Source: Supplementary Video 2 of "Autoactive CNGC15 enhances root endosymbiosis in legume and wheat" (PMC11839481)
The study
The authors screen Medicago truncatula for point mutations in CNGC15a and CNGC15c, calcium channel subunits of the nuclear envelope, and ask how these affect nuclear calcium signals and symbiosis with rhizobia and mycorrhizal fungi.

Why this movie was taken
It shows a root hair cell of the cngc15a mutant P98S (a conserved proline replaced by serine in the first transmembrane helix), apparently without added Nod factor, the rhizobial signal. A companion video shows wild type given Nod factor. The plant carries the calcium reporter Yellow Cameleon 3.6. Only its cpVenus (yellow) emission is shown, pseudo-coloured; the methods give green for low and red for high calcium, though the frames also contain blue. Single panel, widefield fluorescence. Images were collected every 3 s; the methods say the video covers 9 min (199 frames at 3 s would be nearer 10 min). No clock or scale bar; no structure is labelled.

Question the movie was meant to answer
Does the calcium signal in this mutant root hair cell change over time without Nod factor, and if so where and how?

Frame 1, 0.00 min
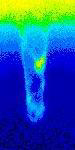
This root hair is a single epidermal cell projecting from the root, and its nucleus is probably the compact, strong cpVenus signal pressed against one flank about midway along the hair. Thin peripheral cytoplasm surrounds a weak-signal region beyond it, most likely vacuole, which largely excludes the reporter, and more cytoplasm collects at the tip.

In wild type, Nod factor perception at the plasma membrane leads CNGC15 channels, working with DMI1 in the nuclear envelope, to release calcium from the envelope lumen. Pumps then refill the store, giving repeated spikes, typically a minute or two apart, that CCaMK decodes to switch on symbiosis genes. Here CNGC15a carries P98S in its first transmembrane helix, and the test is whether the nucleus signals without Nod factor.

When calcium binds Yellow Cameleon, CFP passes more energy to cpVenus, so its emission rises. The nuclear region already outshines the hair's cytoplasm, but a single frame cannot say whether that is a spike, high resting calcium or simply more reporter there. The root's stronger signal probably reflects thick, out-of-focus tissue. A rise and fall at the nucleus, without matching changes elsewhere, would be the evidence for nuclear calcium release.

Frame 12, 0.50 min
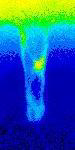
The nucleus brightens modestly over this half minute instead of staying flat: its strong cpVenus area grows by nearly half and its core gains a little by about 0.35 min, then holds. Nod-factor spikes rise within 1–4 s and decline over more than 30 s (PMC6539980); this gain is smaller and takes some 20 s, so it is not an abrupt spike. A slow, small nuclear calcium rise, reporter moving in, or a nucleus turning toward the objective could each produce it. Wild-type spikes usually come 50–100 s apart, so half a minute cannot rule out spontaneous spiking.

The cytoplasm, meanwhile, is moving. A stronger cpVenus streak builds along the flank opposite the nucleus, starting at the hair's base and lengthening toward the tip. Near the tip, the concentrated patch on that same flank fades as the apical cytoplasm becomes more even, and the vacuole's outline shifts. Actin–myosin streaming probably redistributes reporter-rich cytoplasm around the vacuole. A local calcium rise at the base could also brighten the streak, and cpVenus emission alone cannot exclude it.

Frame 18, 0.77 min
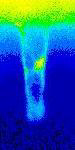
The nucleus eases back a little over these 16 s or so: its cpVenus core dims slightly and the strong area shrinks by about 15%, undoing much of the modest gain of the first half minute. Store release through CNGC15a and DMI1 should make the whole nuclear region jump within seconds and then decay, and no such jump came before this decline. A slow, low-amplitude calcium fluctuation is possible; so is a nucleus turning slightly. With less than a minute recorded, the stretch is still shorter than many spike intervals.

The cytoplasm keeps moving. The reporter-rich streak on the flank opposite the nucleus first reaches farther from the base, then weakens there, and a small bright patch appears farther along that flank, drifting tipward to just past the level of the nucleus. That order favours cytoplasm or organelles carried by actin–myosin streaming, although a travelling calcium rise remains possible. The low-signal vacuolar region beyond the nucleus widens briefly, then narrows as cytoplasm shifts around it. The tip does not visibly advance.

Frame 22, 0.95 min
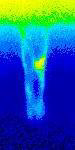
The nucleus begins to brighten again over these 11 s: its strong cpVenus area grows by about a quarter and its core gains clearly more than its usual frame-to-frame flicker. The rise is gradual, well short of the abrupt jump that release from the envelope gives in a Nod-factor spike. A slow nuclear calcium rise could do this, and so could a nucleus turning or reporter-rich cytoplasm gathering around it.

The cytoplasm next to the nucleus changes too. Just tipward of it, on its own flank, a patch of stronger cpVenus appears about halfway through and by the end joins the nucleus as a short tail. Perinuclear cytoplasm is probably being drawn along an actin strand, though calcium leaking from the nuclear envelope could look similar. On the opposite flank, the small patch noted before is gone and a broader, fainter enrichment lies farther tipward, beside the vacuole, consistent with continued streaming. With cytoplasm gathering on both flanks, the low-signal vacuolar region narrows, while the tip stays in place.

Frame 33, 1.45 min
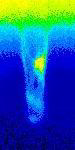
The nucleus keeps brightening slowly while the apical cytoplasm reorganises. Its strong cpVenus area grows by more than a quarter over these 30 s and its centre rises with it, steadily and without a sudden jump. Broadening and brightening together fit a slow nuclear calcium rise, although a nucleus turning or gathering cytoplasm remains possible; the hair's walls do not sharpen overall, so a simple refocus explains it less well. In wild type given Nod factor, the companion movie shows nuclear cpVenus spiking about every 40 s, each spike rising in 3–6 s, so this nucleus is clearly not following that rhythm.

Two reporter-rich lobes near the tip merge by about 1.2 min into one patch, which then becomes an oblique band across the hair. A low-signal pocket opens beyond it, probably a small vacuole, and a faint patch of cytoplasm fills the apex. The visible tip therefore reaches slightly farther, but so quickly that cytoplasm entering a previously dim dome is likelier than wall growth. A local tip calcium rise cannot be excluded. The tail beside the nucleus first lengthens along the vacuole, then shortens and thickens against the nucleus, as streaming cytoplasm would, while the low-signal vacuolar region elongates and then shrinks.

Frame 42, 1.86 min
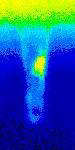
The nucleus reaches the top of a slow brightening that has built for about a minute. Over these 25 s its strong cpVenus area grows by more than a third and lengthens along the hair as the wedge-shaped core fills out, and the core gains a little more before levelling. The gradual pace argues against the sudden envelope release of a Nod-factor spike, but the size of the whole gain makes a slow nuclear calcium rise a serious possibility. A nucleus rotating or stretching along the flank, perhaps pulled by actin, could also enlarge the area, and one emission channel cannot separate the two. The hair's walls near the tip become softer, not sharper, so refocusing of the whole hair is a poor explanation.

Nearer the tip, the cytoplasm evens out. The oblique band first squares across the hair, then from about 1.7 min weakens and spreads as the low-signal vacuolar region beside the nucleus fills in. The apical pocket shrinks to a rounded, probably vacuolar space, and a cytoplasmic strand along one flank joins the band to the apex. This pattern fits streaming cytoplasm better than a local calcium rise. The tip does not advance further.

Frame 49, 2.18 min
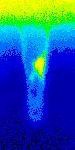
The nucleus stops brightening and eases slightly. Its strong cpVenus core shrinks by roughly an eighth and its peak dips a little, while the outline changes from a slanted wedge to a triangle whose apex points across the hair. The nucleus may be turned or deformed, probably by actin and the shifting vacuole, but a small fall in nuclear calcium after the slow rise would look the same in one emission channel. Just over two minutes without an abrupt spike exceeds many wild-type Nod-factor intervals; slower or irregular spontaneous release remains possible.

The cytoplasm around it keeps rearranging. From about 1.95 min a reporter-rich arm extends from the nucleus toward the opposite flank, probably a transvacuolar strand, and it thickens while a low-signal pocket, likely vacuole, reopens just tipward. The apical pocket persists until about 2.09 min, then fills with cytoplasm as the patch at the apex evens out. With no local flash and no tip advance, streaming remains the likelier cause.

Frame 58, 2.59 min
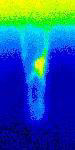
The nucleus still shows no abrupt calcium spike. Its core gains a slightly stronger cpVenus centre by the end, but this is small and close to its earlier flicker. Its outline becomes blunter and fuller from about 2.27 to 2.45 min, then returns to a triangle. That reversible change without a matching surge supports a nucleus being turned or deformed, probably by actin and the vacuole. From about 2.55 min a reporter-rich extension also stands out on its base-facing side, probably perinuclear cytoplasm drawn along the flank.

Toward the tip, cytoplasm gathers on the nucleus's flank. The low-signal pocket, likely vacuole, lengthens tipward nearer the opposite flank while the arm crossing from the nucleus weakens. A separate apical patch joins the denser cytoplasm behind it by about 2.55 min, and the tip does not advance. Gradual streaming explains this asymmetry best, though a modest local calcium rise cannot be excluded. Quiet time now reaches about 2.6 min.

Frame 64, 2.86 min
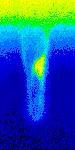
The nucleus still gives no calcium spike. The slightly stronger cpVenus centre seen at 2.59 min eases back rather than building into a surge, so it was probably flicker. The thin base-facing extension shortens as the strong core stretches into that corner, ending as a longer wedge along the flank without a brighter peak. This again fits a nucleus being deformed or turned, with perinuclear cytoplasm drawn in, better than release from the envelope.

Reporter-rich cytoplasm shifts along the nucleus's flank. The patch near the apex weakens from about 2.7 min while a stronger one appears farther back, between tip and nucleus, then stretches baseward into a streak reaching the nucleus by the end. That order suggests actin-driven return flow from the apex, though a modest local calcium rise could also contribute. The low-signal pocket, likely vacuole, narrows and partly fills. At the hair's base, the same flank strengthens too. The tip does not advance, and quiet time reaches almost 2.9 min.

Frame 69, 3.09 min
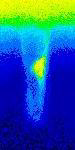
The nucleus still gives no calcium spike. Its strong cpVenus core becomes a slightly fuller half-moon against the flank, but the peak only flickers. Quiet time passes three minutes, so regular spiking at a typical Nod-factor pace looks less likely here, although slower or irregular spontaneous spikes remain possible.

Cytoplasm on the nucleus's flank keeps flowing. The reporter-rich streak first spans much of the distance from nucleus to tip, strengthens nearest the nucleus by about 3.05 min, then shortens into a tapered tail on its tipward side. Beside it, the low-signal pocket, probably vacuole, reopens at about 2.91 min, lengthens, partly fills, and ends as a dim zone reaching back alongside the nucleus. The apex thins at the end, with a small dim patch just behind it, while the hair's base becomes stronger. Actin-driven streaming around a mobile vacuole, perhaps with net movement baseward, explains this better than a calcium wave, though a modest cytosolic rise cannot be excluded. The tip does not advance.

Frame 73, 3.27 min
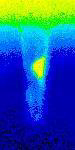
The nucleus starts a second slow enlargement. Its strong cpVenus area grows by about a tenth from 3.09 to 3.18 min and keeps the gain, and the core ends stronger despite a flicker at 3.23. This is too gradual for the abrupt jump and slower decay of a Nod-factor spike, but a slow nuclear calcium rise is possible, alongside a nucleus spreading across the hair. No abrupt spike has come in almost 3.3 min.

The cytoplasm now gathers on the flank opposite the nucleus. From about 3.18 min a reporter-rich patch builds there, between nucleus and tip, and begins to shift baseward only at the end, while the low-signal pocket just tipward of the nucleus, probably vacuole, shrinks and fills. The nucleus's tipward tail shortens as the apical cytoplasm thins, leaving a larger dim zone behind a small patch at the apex. At the hair's base, also opposite the nucleus, a small bright spot appears at 3.18 min, peaks at 3.23 and then shrinks, perhaps an organelle or cytoplasm passing through. Actin-driven streaming around a shifting vacuole probably explains this exchange between flanks, though a brief local calcium rise at the base cannot be excluded. The tip does not advance.

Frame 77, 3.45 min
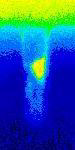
The nucleus continues its second slow brightening: its strong cpVenus area grows by another eighth or so and the core rises with it, making the strong region the largest so far. No abrupt surge occurs, so this is unlike a Nod-factor spike, but the steady gain fits a slow nuclear calcium rise as well as a nucleus spreading or turning.

Cytoplasm on the flank opposite the nucleus is moving back toward the root. The reporter-rich patch there slides baseward through successive frames and draws out into a narrow streak, covering roughly a third of a nuclear length in 11 s. If the nucleus is about 10 µm long (there is no scale bar), that is around 0.3 µm per second, plausible for cytoplasm or organelles carried by myosin along actin and much slower than most calcium waves in other cells. A stationary local calcium rise would not shift this way.

A dim zone, probably vacuole, reopens just tipward of the nucleus as its tail shrinks to a short cap. Near the tip, the small apical patch fades while cytoplasm just behind it becomes denser, so the apex is thinning without tip advance.

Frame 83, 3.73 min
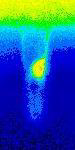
The nucleus holds its enlarged, strong cpVenus state without rising further: the core flickers and ends no stronger than it began, and the strong area stays at the largest extent reached so far. Its tapered tipward end becomes blunt and the outline fills into a half-moon, so the nucleus is also turning or being deformed, probably by actin and the vacuole. A plateau this long is unlike a Nod-factor spike, though a slow, sustained calcium rise is possible. With more than 3.7 min gone, regular spontaneous spiking at a Nod-factor pace looks less likely here, although one cell cannot exclude rarer events.

The cytoplasm beyond it separates again. The reporter-rich streak on the opposite flank stops moving baseward and is lost by about 3.59 min, as a low-signal pocket, probably vacuole, opens just tipward of the nucleus. The pocket partly fills, then reopens across much of the hair, leaving denser cytoplasm gathered closer to the apex. Streaming around a mobile vacuole explains this best, though a weak local calcium rise near the apex cannot be excluded. The tip does not advance.

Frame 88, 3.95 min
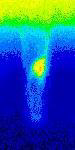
Cytoplasm is moving back into the apex and the space just tipward of the nucleus, while the nucleus still gives no calcium spike. The low-signal pocket there, probably vacuole, breaks up from about 3.82 min and is largely filled by the end, so the dense apical cytoplasm spreads into a more even column. A small reporter-rich patch forms at the very apex by 3.86 min and stays. The visible tip reaches slightly farther, mostly by 3.82 min. If the hair is 10–15 µm wide (there is no scale bar), wall growth would have to run at several micrometres a minute, faster than root hairs usually grow, so streaming into a dim dome is likelier. A weak apical calcium rise cannot be excluded.

The nucleus tapers again at its tipward end and its cpVenus core ends slightly stronger but smaller, which fits turning or deformation plus flicker rather than envelope release. Along its flank, the basal cytoplasmic streak weakens at the end. Quiet time approaches four minutes.

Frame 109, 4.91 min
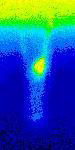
A pulse of cytoplasm fills the apex and then withdraws, while the nucleus slowly loses part of its strong signal. Reporter-rich cytoplasm first strengthens along the nucleus's flank. The apical patch then grows to its strongest at about 4.45 min, as a low-signal pocket, probably vacuole, opens on the opposite flank. From 4.59 min the patch stretches baseward, mainly along that opposite flank, and by the end only a small apical remnant is left and a cap of cytoplasm lies against the nucleus. Out along one side and back along the other suggests actin-driven circulation. A slow tip calcium rise could add to the brightening, but would not by itself explain this displacement. The visible tip extends slightly and then recedes, so it was cytoplasm filling the dome, not wall growth.

The nucleus sharpens tipward, then rounds into a smaller half-moon: over the minute its strong cpVenus area shrinks by about a fifth and its core dims slightly, with a brief recovery near 4.5 min. A slow calcium decline, reshaping, or some loss of focus could each do this. With nearly five minutes and no abrupt spike, Nod-factor-paced spontaneous spiking looks unlikely in this cell.

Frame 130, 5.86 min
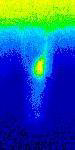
The nucleus dims slowly while cytoplasm drains from the apex. Its cpVenus core and strong area decline to a low at about 5.5–5.6 min and then recover only partly, with no abrupt rise. On its base-facing side it draws out a tapered tail along the flank, clear from 5.09 to 5.55 min and then retracted, and it ends as a narrower oval with more cytoplasm visible between it and the wall. A nucleus pulled and turned by actin fits the reshaping, and a slow fall in nuclear calcium could add to the dimming. The hair's walls also blur through this stretch, so loss of focus probably contributes.

The apical remnant shrinks and merges by 5.23 min into a more even column. From about 5.55 min the reporter-rich cytoplasm concentrates farther back while the apex thins, leaving a wedge broadest against the nucleus. This continues the baseward return flow, probably actin-driven; falling tip calcium could add to the dimming but would not explain the gain farther back. The visible tip recedes slightly, which cytoplasm leaving and blur would both produce. Nearly six minutes have passed without a Nod-factor-like spike.

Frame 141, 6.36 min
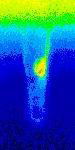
The nucleus dims to its faintest state since about 0.9 min, then brightens sharply. Its cpVenus core and strong area shrink until 6.27 min while a thin column of cytoplasm persists toward the apex. By 6.36 min the nucleus is fuller and presses against the flank, its strong area almost doubled, and its core is back to the strength it had at 3.5–4.5 min. Abrupt calcium release from the envelope could begin this way, but the whole hair changes in the same few seconds. Its walls sharpen about twofold near the base, a narrow cytoplasmic strand stands out from the base to the nucleus, peripheral cytoplasm outlines a dim, probably vacuolar pocket near the apex, and the root's signal and edge shift too. A refocus therefore occurred and accounts for at least much of the step, though a calcium rise starting at the same moment could be hidden inside it. Further nuclear brightening, or a decay back toward the earlier level with the hair still sharp, would point to calcium.

Part of the preceding nuclear dimming, narrowing and apical thinning was probably focus drift, since the walls had blurred to their softest just before. The apparent tip extension is not evidence of growth.

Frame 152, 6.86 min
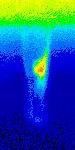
The nucleus goes on brightening after the hair has snapped into focus, which the refocus alone does not explain. Its cpVenus core climbs clearly from 6.36 to about 6.6 min, to the strongest level so far, and then holds there for the remaining 15 s or so. The hair's walls are no sharper during that climb than at 6.36 min, so part of the rise probably reflects nuclear calcium, although a nucleus turning or moving into the focal plane could also do it. The pace is much slower than Nod-factor spiking: in the treated wild-type companion, a spike rises in 3–6 s and is over in roughly 15 s. The nucleus also changes from a rounded body to a triangle drawn out baseward along its flank, probably by actin pulling on it.

The cytoplasm beyond it withdraws from the apical half. The column shortens from 6.55 min, and by the end a denser wedge sits against the nucleus, leaving a dim, probably vacuolar space edged by faint peripheral cytoplasm. A small apical patch remains, strongest at 6.64 min. Because the nucleus stays well defined meanwhile, actin-driven baseward flow is likelier here than focus drift. The strand toward the base blurs only in the last 10 s.

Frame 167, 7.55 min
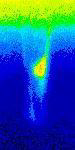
The nucleus passes its brightest point and begins a clear decline. Its cpVenus core peaks at about 7.05 min and by 7.55 min has lost nearly half of the gain made since 6.27 min, while the strong area keeps about the same size. The flank near the base softens a little from about 6.9 to 7.4 min and sharpens again by 7.55, but the nucleus does not recover with it, so defocus is not a sufficient cause. A slow calcium transient, far longer than a Nod-factor spike, fits this time course; nuclear turning, as its base-facing tail shortens, remains an alternative. The strand running to the base becomes continuous and stronger by 7.45–7.55 min.

The cytoplasm at the apex appears to turn the corner and collect along the flank opposite the nucleus. The small apical patch persists to about 7.09 min. By 7.18 min a second patch just behind the tip on that flank joins it in a curve, and then the apical part fades as the flank patch lengthens into a streak reaching back toward the nucleus. This order fits actin–myosin circulation around a large vacuole better than a local calcium rise, though a weak one could add to it. The tip does not advance.

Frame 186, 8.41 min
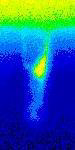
The nucleus finishes its decline while cytoplasm reconnects it with the apex. Its cpVenus core falls to about 8.1 min, back to roughly the level of 2–5 min, and then flickers there, although the flank beside it is as sharp as just after the refocus for much of the decline and its strong area barely changes. A slow nuclear calcium transient, rising from about 6.3 min and spent by about 8.1, would do this; the nucleus also narrows as its base-facing end draws out, so reshaping may contribute. Its length sets it apart from a wild-type Nod-factor spike.

The streak on the opposite flank gathers into a rounded patch behind the tip by 7.82 min and enlarges until about 8.14 min. Meanwhile the nucleus's tipward wedge lengthens, and by 8.27 min the two meet as an oblique column across the previously dim, probably vacuolar space. A transvacuolar strand carrying actin-driven flow fits this; a local apical calcium rise cannot be excluded but would not itself explain the bridge.

Near the base on the opposite flank, a small bright spot appears at 8.00 min, moves tipward beside the nucleus by 8.27 min, then fades, probably an organelle or cytoplasm being carried. This flank therefore carries traffic tipward as well, so the circulation I proposed is not fixed in direction.

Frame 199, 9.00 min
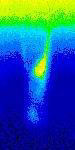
The cytoplasmic bridge between apex and nucleus comes apart again. The column holds to about 8.73 min and begins to pinch at 8.82, and by 9.00 min a low-signal gap, probably vacuole, separates a rounded apical patch from a wedge of cytoplasm against the nucleus. The patch ends slightly brighter and nearer the tip. A transvacuolar strand breaking, with its contents drawn both ways by actin-driven flow, fits this; a weak apical calcium rise could add to the patch but would not open the gap.

On its other side, the nucleus stays anchored to a strand that thickens and strengthens toward the base from about 8.59 min, probably as cytoplasm gathers along it.

The nucleus keeps its teardrop shape, and its cpVenus centre only flickers around the level it returned to. Nine minutes thus bring no repeated sharp spiking in this one cell, but its nuclear signal did rise and fall slowly: up from about 0.8 to 1.9 min, further from about 3.1 to 3.5, down to 6.27, then up to a peak near 7.05 and back by about 8.1. Slow spontaneous nuclear calcium release would fit; the CFP channel would be needed to separate it from reshaping and focus.

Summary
In a root hair responding to Nod factor, CNGC15 channels and DMI1 release calcium from the nuclear envelope and pumps refill it, giving repeated nuclear spikes. Here CNGC15a carries P98S and apparently no Nod factor was given. The nucleus showed no repeated sharp spikes in nine minutes, but its cpVenus signal rose and fell slowly. After a small early fluctuation, its strong area and core grew from about 0.8 to 1.9 min, levelled, grew again from about 3.1 to 3.5 min, and declined to a low at 6.27 min. It then brightened sharply, partly because the whole hair came into focus at 6.36 min, kept rising after that to a peak near 7.05 min, and returned to its earlier level by about 8.1 min.

The cytoplasm kept moving, probably along actin. It slid baseward at 3.3–3.5 min, filled the apex by 4.45 min and withdrew by 5.86 min, when focus drift probably contributed. It bridged apex and nucleus by 8.27 min and separated again by 9.00 min. The tip did not convincingly grow.

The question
Yes, with limits: the cpVenus signal changes without Nod factor, and at the nucleus it changes slowly. Compare 0.77, 1.86, 3.5, 6.27, 7.05 and 8.1 min. The Nod-factor-treated wild-type companion, shown in the same channel, spikes about every 40 s, each spike rising in 3–6 s, so such spikes would have been visible here; none are. A slow, low-frequency nuclear calcium signal is the reading I now favour, because the first two rises came without the hair sharpening, and the last rise and fall outlasted the refocus. Nuclear reshaping, cytoplasm gathering and depth changes could still imitate it. Root signal stayed within about 1% until a small drop at the refocus, which argues against lamp drift. In the cytoplasm, signal mostly shifts position, as streaming would cause. Proof needs the cpVenus/CFP ratio, longer recordings, and untreated wild type.

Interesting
The nucleus stays on one flank, a little under midway along the hair, while its outline changes repeatedly. Actin may hold and deform it while the hair is not elongating. I am moderately confident of the reshaping, but not of its cause. A nuclear-envelope marker imaged in 3D, with and without latrunculin, would test it and show how much of the slow signal is shape.

A strand from nucleus to hair base becomes continuous by about 7.5 min and is strong by 9.00 min. It could be a cytoplasmic track anchoring the nucleus or preparing it to move. The strand is clear; its role is a guess. Actin and microtubule markers, and longer tracking, would show whether the nucleus follows it.

Cytoplasm circulates without a fixed direction, and the apex repeatedly fills and empties. This could reflect a mature hair with a mobile vacuole, or an effect of altered calcium on streaming. I am fairly sure of the movement, unsure of any link to P98S. Vacuole-membrane labelling and streaming speeds in age-matched wild type and mutant hairs would separate these.

